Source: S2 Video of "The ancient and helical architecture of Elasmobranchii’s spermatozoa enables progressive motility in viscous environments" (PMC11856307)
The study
The authors film live sperm of a freshwater ray (Potamotrygon motoro), a skate (Raja asterias) and a shark (Scyliorhinus canicula) in artificial seminal fluid thickened with 0 to 2% methylcellulose (MC), and test how viscosity affects their movement and their behaviour in unencapsulated sperm clusters (spermatozeugmata).

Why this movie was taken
It concerns the cytoplasmic sleeve, an extra layer covering the sperm midpiece before activation. Phase-contrast microscopy, x20 or x100 objective, no fluorescent marker; grey levels show only optical contrast. The file opens with a title card, then shows clips in sequence. The text describes clip a as swimming sperm carrying a sleeve; its species and MC are not given there. Clip b shows a sperm cluster and its surroundings in 0.125% MC (about 5 mPa s, called medium viscosity). Its label says shark, but the text says skate, so the species is unsure. Recording was at 193 or 2000 frames per second; playback speed and scale are not stated.

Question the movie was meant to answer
Where is the cytoplasmic sleeve relative to the sperm, and what happens to it as sperm move?

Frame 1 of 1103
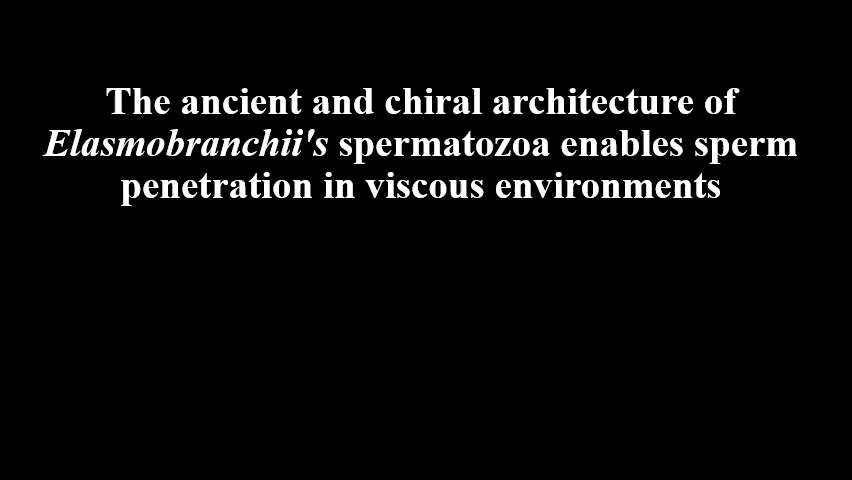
Elasmobranch sperm are built for internal fertilisation, in which they must work through the viscous secretions of the female tract. From other work, each cell has a long, corkscrew-shaped head tipped by an acrosome, a midpiece packed with mitochondria, and a flagellum in which a dynein-driven axoneme is flanked by stiffening longitudinal columns. Flagellar bending, powered by ATP, pushes the cell forward, and rotation of the helical head can add screw-like thrust when the fluid resists slipping. In unencapsulated spermatozeugmata, many sperm are held together in a cluster without an outer capsule, and must leave it to swim singly.

The cytoplasmic sleeve is an extra layer of cytoplasm around the midpiece before activation, probably left over from sperm formation. While in place it could add drag or limit bending there, though it might also protect the midpiece. The clips should test whether it stays put, slides along the cell or comes off during movement, and whether shed sleeves gather around clusters. Methylcellulose sets the resistance that beating cells work against.

No cell is visible yet: this frame is only a title card, so its claim about viscous penetration is the authors' conclusion, and the state of the sperm and sleeve remains unknown.

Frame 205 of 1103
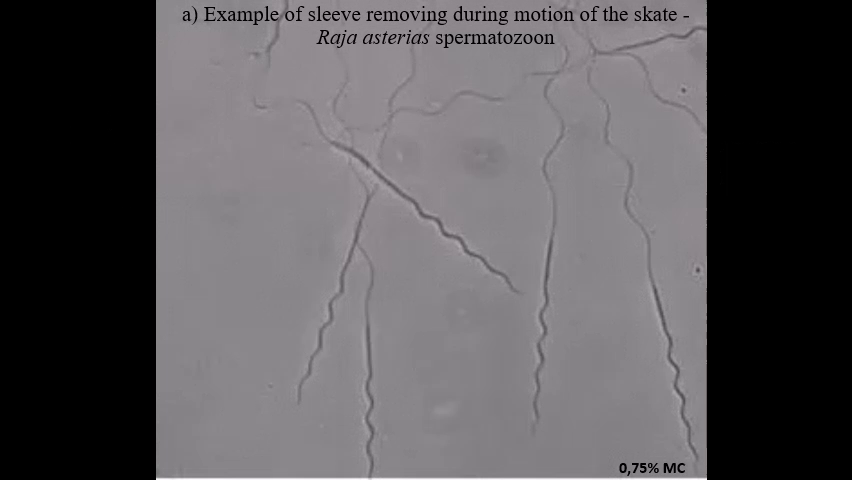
Skate sperm (*Raja asterias*, by the clip's label) now appear in 0.75% MC, a thicker medium than the one given for clip b, and one of them probably still carries its cytoplasmic sleeve. Each well-resolved cell has a corkscrew head, then a smoother, nearly straight stretch that is probably the midpiece, then a much thinner flagellum. In the obliquely lying cell, a narrow pale notch ends the midpiece, and behind it a second thick segment, nearly as long as the midpiece, surrounds the front of the flagellum. Head plus midpiece ahead of the notch are as long as in its neighbours, which have no such extra segment. The sleeve of this cell therefore seems to sit just behind the midpiece rather than over it, perhaps because it has already begun to slide.

The flagella hold several broad bends while the midpieces stay almost straight, which fits a stiff, mitochondria-packed segment. Dynein sliding in the axoneme would produce such bends, but a single live view cannot show whether they are travelling or whether the cells are advancing. Most heads point roughly the same way and several flagella cross or converge behind them, so neighbours may be mechanically coupled or tethered by their tails.

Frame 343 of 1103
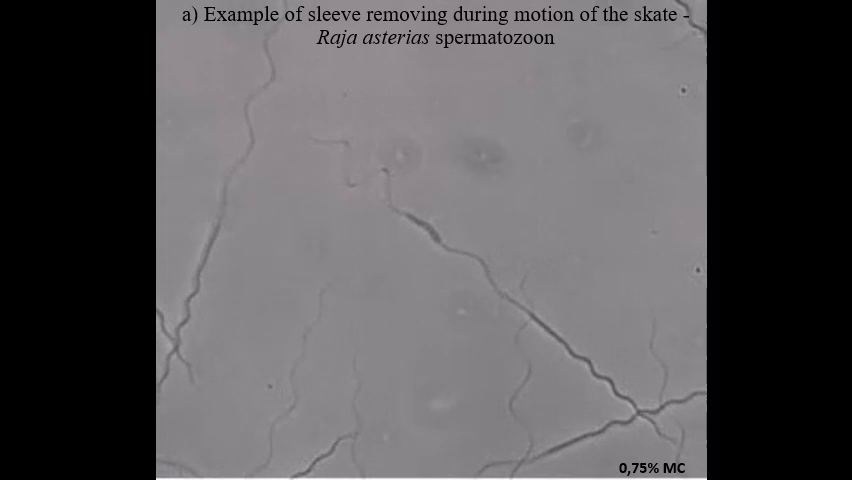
The obliquely swimming skate sperm is pulling out of its cytoplasmic sleeve, and it swims faster as it does so. At first the sleeve rides forward at the cell's own speed, just behind the midpiece, and the cell advances at only about half the speed of its neighbours. Bends in its trailing flagellum then almost stand still in the fluid, so waves run along it at roughly a third of the speed seen in neighbours. The sleeve then stops quite abruptly, a stretch of bare flagellum opens between it and the midpiece, and the cell speeds up by about half while neighbours, followed through the same stretch, swim faster throughout.

The flagellum still runs through the sleeve, so this is slippage toward the tail tip rather than completed shedding. Drag on so short a tube would hardly halve the speed by itself, so the sleeve probably also restrained bending at the front of the flagellum. The reverse order is possible too: the cell may have begun to beat harder for another reason and torn itself free.

All the clearly followed cells travel head-first with their flagella trailing. Neighbours swim out of view independently, so the crossed tails noted earlier were probably only overlapping, not tethered. Those neighbours show no comparable sliding thickening; they may already have lost their sleeves, or still have them tightly fitted.

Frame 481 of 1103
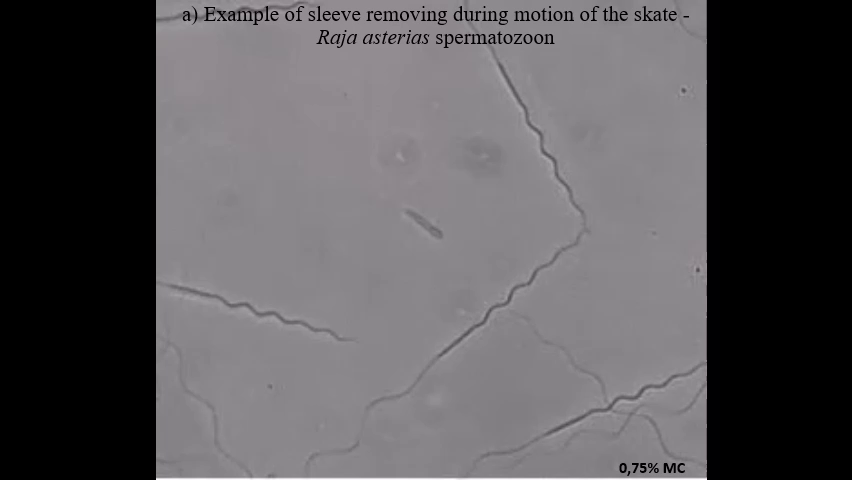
The skate sperm has now shed its sleeve completely: the flagellum draws forward through it until the tail tip slips out of the sleeve's front end, leaving the sleeve behind as an isolated short rod. The sleeve therefore comes off over the tail tip, completing the slippage seen earlier. While the flagellum still ran through it, the sleeve tilted, flexed and was pushed back by about a fifth of its length, probably by passing bends, so it was not firmly stuck to the glass. Once empty, it straightens, drifts slightly after the departing cell and then stays almost still, with no motility of its own. It keeps its length and shows two darker edges around a paler core, suggesting a cohesive tube of cytoplasm rather than loose fluid that disperses.

The cell reaches about twice the speed it had with the sleeve behind its midpiece, level with its neighbours, and bends again run backward along its bared flagellum. This gain comes while the sleeve is still threaded on the rear flagellum, so leaving the front of the flagellum matters more than final loss. It fits a sleeve that hampers beating, though one cell cannot prove cause. The body leaves the field just before the tip clears, so any last change in speed is not seen. Newly arriving sperm have corkscrew heads and slim, straight midpieces without a sliding thickening, consistent with sleeves already lost.

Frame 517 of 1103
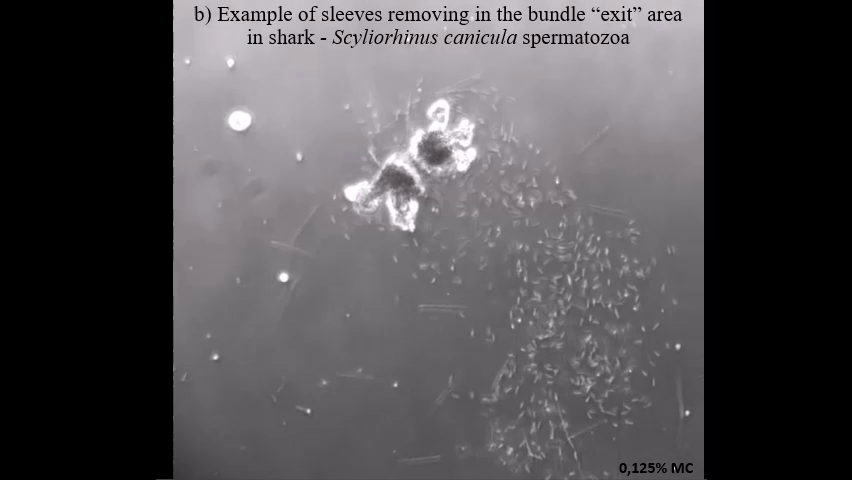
The sperm cluster appears to have released many cells already, leaving a broad trail of cast-off sleeves on one side. This is a new clip in thinner medium (0.125% MC), labelled shark although the text says skate. Hundreds of short, similarly sized rods spread from beside the two-lobed spermatozeugma, and they resemble the empty sleeve seen leaving the skate sperm. They are therefore probably shed sleeves, but no rod is seen coming off a cell here, so cell fragments remain possible.

The rods are sparse on the opposite side and densest some distance from the cluster. Sperm may leave mainly by one route and lose their sleeves after swimming a short way, as slippage along the tail would predict. Alternatively, the cluster may have moved, or fluid flow may have carried the sleeves away. Only a few long, thin forms, probably single sperm, lie around it, so most departed cells may already have swum off.

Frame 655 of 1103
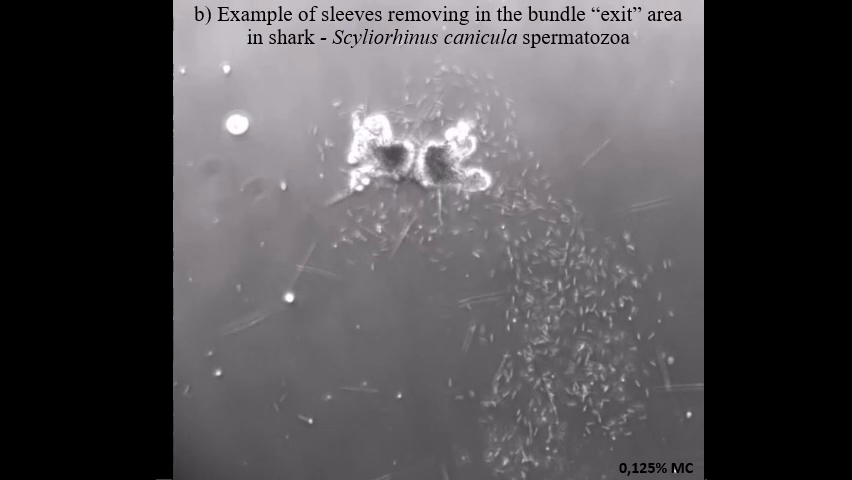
The paired sperm clusters turn together almost on the spot, through just over a third of a turn, and their exit zone appears to turn with them. Their outward-facing lobes keep changing shape, folding and spreading. They are probably bundles of beating flagella, with heads packed toward the darker bodies and the facing rims; slightly off-axis thrust from the two sides would supply the turning force.

Thin forms, probably emerging sperm, project from one side of the junction throughout, and at least one slides steadily outward. During the turn a second, finer fan also appears on the opposite side, so sperm probably leave the junction both ways. Dozens of rods now occupy the previously sparse area that the first side has come to face. This supports local shedding soon after exit, but rods outside the distant trail hardly increase in total, so swirling fluid may have brought many of them, and no single sleeve can be followed off its cell.

The distant rods barely shift, so strong bulk flow is an unlikely cause of the long trail. A cluster that moved while releasing sperm explains it better, and release now appears to be continuing rather than nearly finished.

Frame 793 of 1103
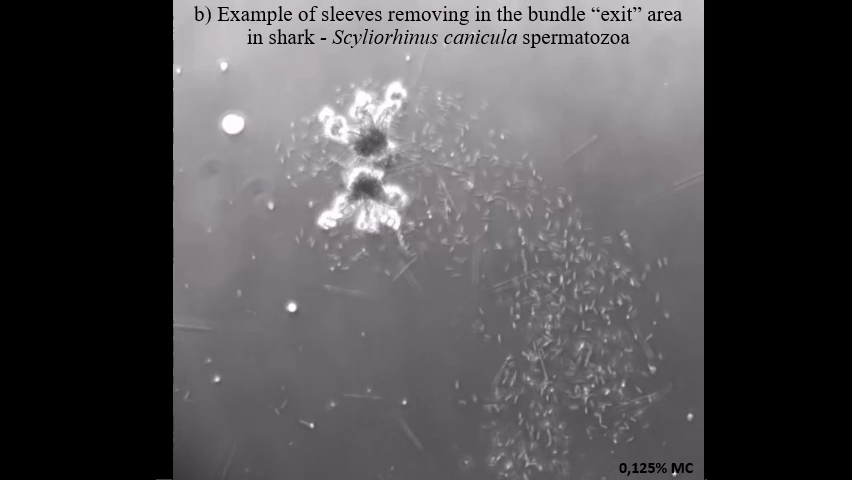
The two-part sperm cluster makes about another quarter turn, slowing towards the end, while its two dark bodies stay joined and roughly equally spaced. The pair therefore still works as one mechanical unit, probably turned by unbalanced thrust from its beating flagellar bundles. Those lobes keep reshaping: they gather into compact fans midway, then splay into separate stalks with looped tips, as bundles beating in partial coordination might.

The side of the junction with most emerging forms now faces the old trail, where fresh fine fans appear and many rods lie in between; fine forms also show on the other side of the junction. The area this side previously faced still holds most of its rods, apart from a part now covered by the turning pair. The rods there were thus mostly left in place rather than swept round with the exit zone. Rods outside the distant trail become slightly more numerous while the trail itself stays the same, which fits slow continued shedding, although uncovering could add to the count.

A thin tuft also stays attached to one outer lobe as the pair turns, suggesting some projecting sperm remain tethered. The distant trail holds its shape, so stirring is local, and no individual sleeve is seen detaching.

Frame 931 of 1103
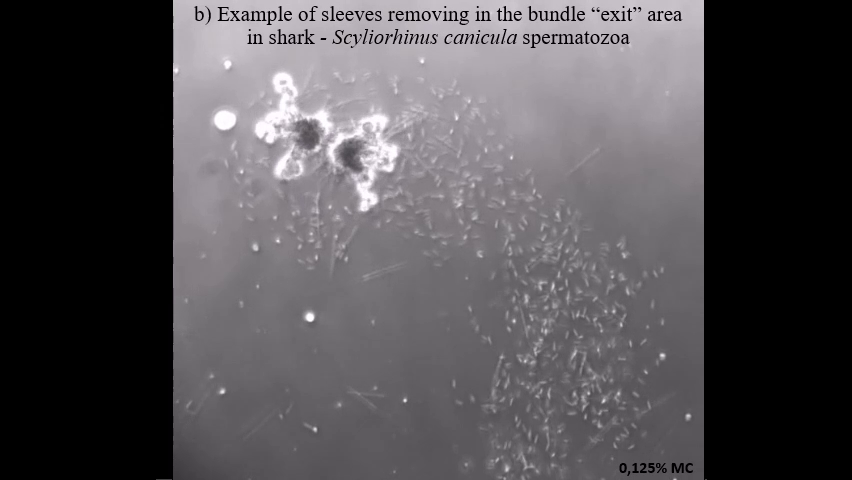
The joined sperm clusters are now travelling as well as turning. They rotate about another 65–70 degrees at a fairly even pace, while their shared centre shifts away from the old trail by nearly one body spacing. The rods left behind form a curved band from the distant trail to the pair's recent position, and the far trail barely moves. A round body ahead of the pair shifts only about a fifth as far, so bulk flow is unlikely to have carried the clusters, although flow very close to them could still contribute. This strengthens the idea that a moving cluster lays down sleeves along its path.

The outer flagellar lobes keep folding, and some extend into narrow, looped stalks. Their uneven spread could leave a small net thrust alongside the turning force, so the pair drifts as it spins.

Long, thin forms, probably sperm, lie on both sides of the junction, some roughly aligned with it, which supports a two-sided exit, though some could be passing cells. Rods accompany them. In the strip the pair is leaving, their number rises by about a fifth while the distant trail stays unchanged, as expected if shedding continues there, but no sleeve is seen coming off a cell.

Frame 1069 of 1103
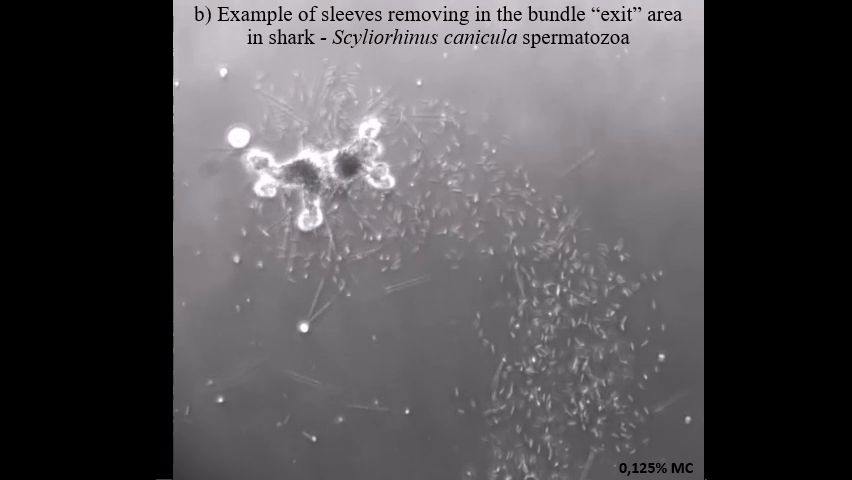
The joined clusters nearly stop turning. They rotate roughly 35 degrees further, mostly early on, then stop gaining and slip back by a few degrees while their centre shifts sideways by about half a body spacing. As they slow, their outer lobes draw into narrower stalks with looped tips before one splays again. The beating bundles' turning forces probably now roughly balance. A nearby round body drifts partly with the pair, so local flow may contribute, although the distant trail stays almost fixed.

Thin forms, probably sperm, now fan from both sides of the junction, supporting a two-sided exit. Two whose leading ends converge advance away from it, faster than the loose particles drift, until they reach a small round particle and appear to stop there, perhaps stuck.

Rods also become more numerous beside the junction on both sides, even after rotation has nearly stopped, so sweeping by rotation is not the whole explanation. Continued shedding close to the exit would account for it. Yet the number of rods outside the distant trail hardly changes overall, so local gathering, drift or uncovering as the pair shifts could also add to the count, and no sleeve is seen leaving its cell.

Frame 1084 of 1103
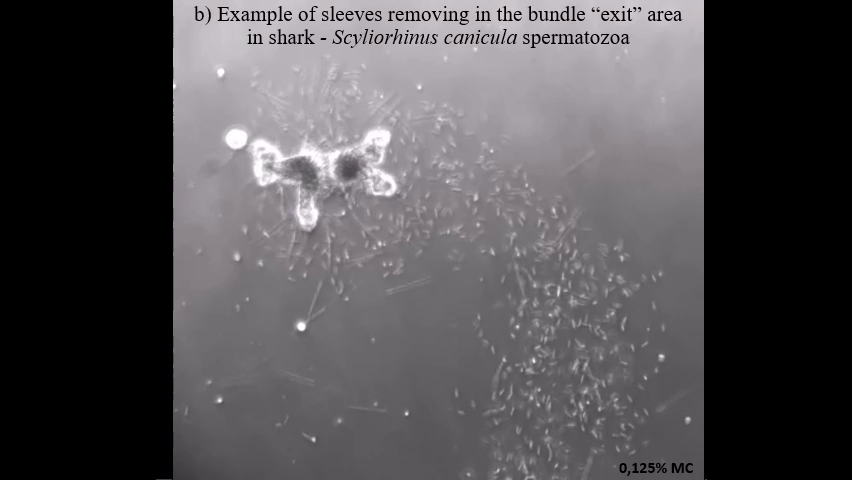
The joined clusters have now reversed: the pair turns back by about 8 degrees, opposite to its long earlier rotation and at a similar pace, with its centre staying put. Its flagellar bundles are still active, for the outer lobes keep reshaping: paired tips on one side repeatedly draw together and part, and one stalk narrows and rounds up again. Dynein-driven beating therefore probably continues, and as the bundles rearrange, their turning forces have passed through balance and now lean the other way. The earlier pause thus looks like balance rather than exhaustion.

The nearby round body shifts very slightly while the pair's centre stays put, which weakens its use as evidence that flow carried the clusters. The two converging forms still end at their small particle, consistent with sperm stuck there; its slight shift resembles that of other loose particles, so it need not be pushed by them.

The fan of thin forms and the surrounding rods change little, and no sleeve is seen coming off. This brief stretch adds no direct evidence of shedding at the exit; the link still rests on the rods' resemblance to the sleeve shed in the first clip.

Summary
Elasmobranch sperm pair a corkscrew head with a slim midpiece and a bending flagellum, whose dynein-driven beat (known from other work) pushes the cell through viscous fluid. In 0.75% MC, skate sperm swam head-first (frames 205–481). One cell carried its cytoplasmic sleeve as a thick segment just behind the midpiece and swam at about half the speed of its neighbours. Near frame 287 the sleeve stopped, the flagellum began to slip forward through it, and the cell sped up, reaching about twice its earlier speed and matching its neighbours by about frame 350. The tail tip cleared near frame 431, leaving an intact, nearly still rod. The sleeve probably restrained bending at the front of the flagellum as well as adding drag.

In 0.125% MC (frames 517–1084, species uncertain), a two-bodied sperm cluster lay beside a trail of hundreds of similar rods, probably shed sleeves. The joined bodies rotated, shifted away from the trail, nearly stopped turning by about frame 1069 and then turned back by about 8 degrees, while their lobes kept reshaping. Thin forms, probably sperm, fanned from both sides of the junction. Rods outside the distant trail rose by roughly a third over the clip, while the trail itself stayed about constant. Playback speed is unstated, so real rates remain unknown.

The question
The movie answers partly. For one skate sperm the answer is clear: when first seen, the sleeve sits just behind the midpiece, around the front of the flagellum; it then slides back along the flagellum (frames 287–343) and comes off over the tail tip (near frame 431) as a cohesive tube, while the cell swims on faster than before. How it sits on the midpiece before activation, and how it leaves it, are not shown. One cell cannot show that shedding is universal or that it causes the gain in speed.

For clusters, the evidence is indirect. Rods resembling the empty sleeve form a trail and increase in the area around the pair (frames 517–1084), suggesting shedding during or soon after exit. No rod was seen leaving a cell, and stirring, drift or uncovering could add to the count.

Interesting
1. The cell doubled its speed once the sleeve left the front of its flagellum, before the sleeve came off the tail. Bends behind the sleeve had almost stood still in the fluid, while those of neighbours ran backward. The sleeve may act as a brake on the beat, or a stronger beat may have freed the cell. The change is clear, but it is one cell; tracking beat and speed in many cells before and after slippage would separate these.

2. The empty sleeve straightens and keeps its length. It may have a membrane or cytoskeletal scaffold that recovers its shape. Confidence is moderate, from one sleeve; electron microscopy, tubulin and actin labelling, and bending tests on isolated sleeves would check this.

3. The joined clusters rotate, drift, pause and then turn back while their lobes still reshape (frames 655–1084). Bundled flagella may generate unbalanced forces whose sum changes sign as bundles reorganise. The motion is clear but the cause is uncertain. Particle tracking around clusters, with and without a dynein inhibitor, would separate self-propulsion from flow.

4. Rods form a curved band from the old trail to the clusters' recent position, and thin forms fan from both sides of the junction. A moving cluster may release sperm there and record its path in sleeves. Confidence is low to moderate. Labelling sleeves and sperm heads separately, then filming at high magnification from first release, could show where each sleeve detaches.

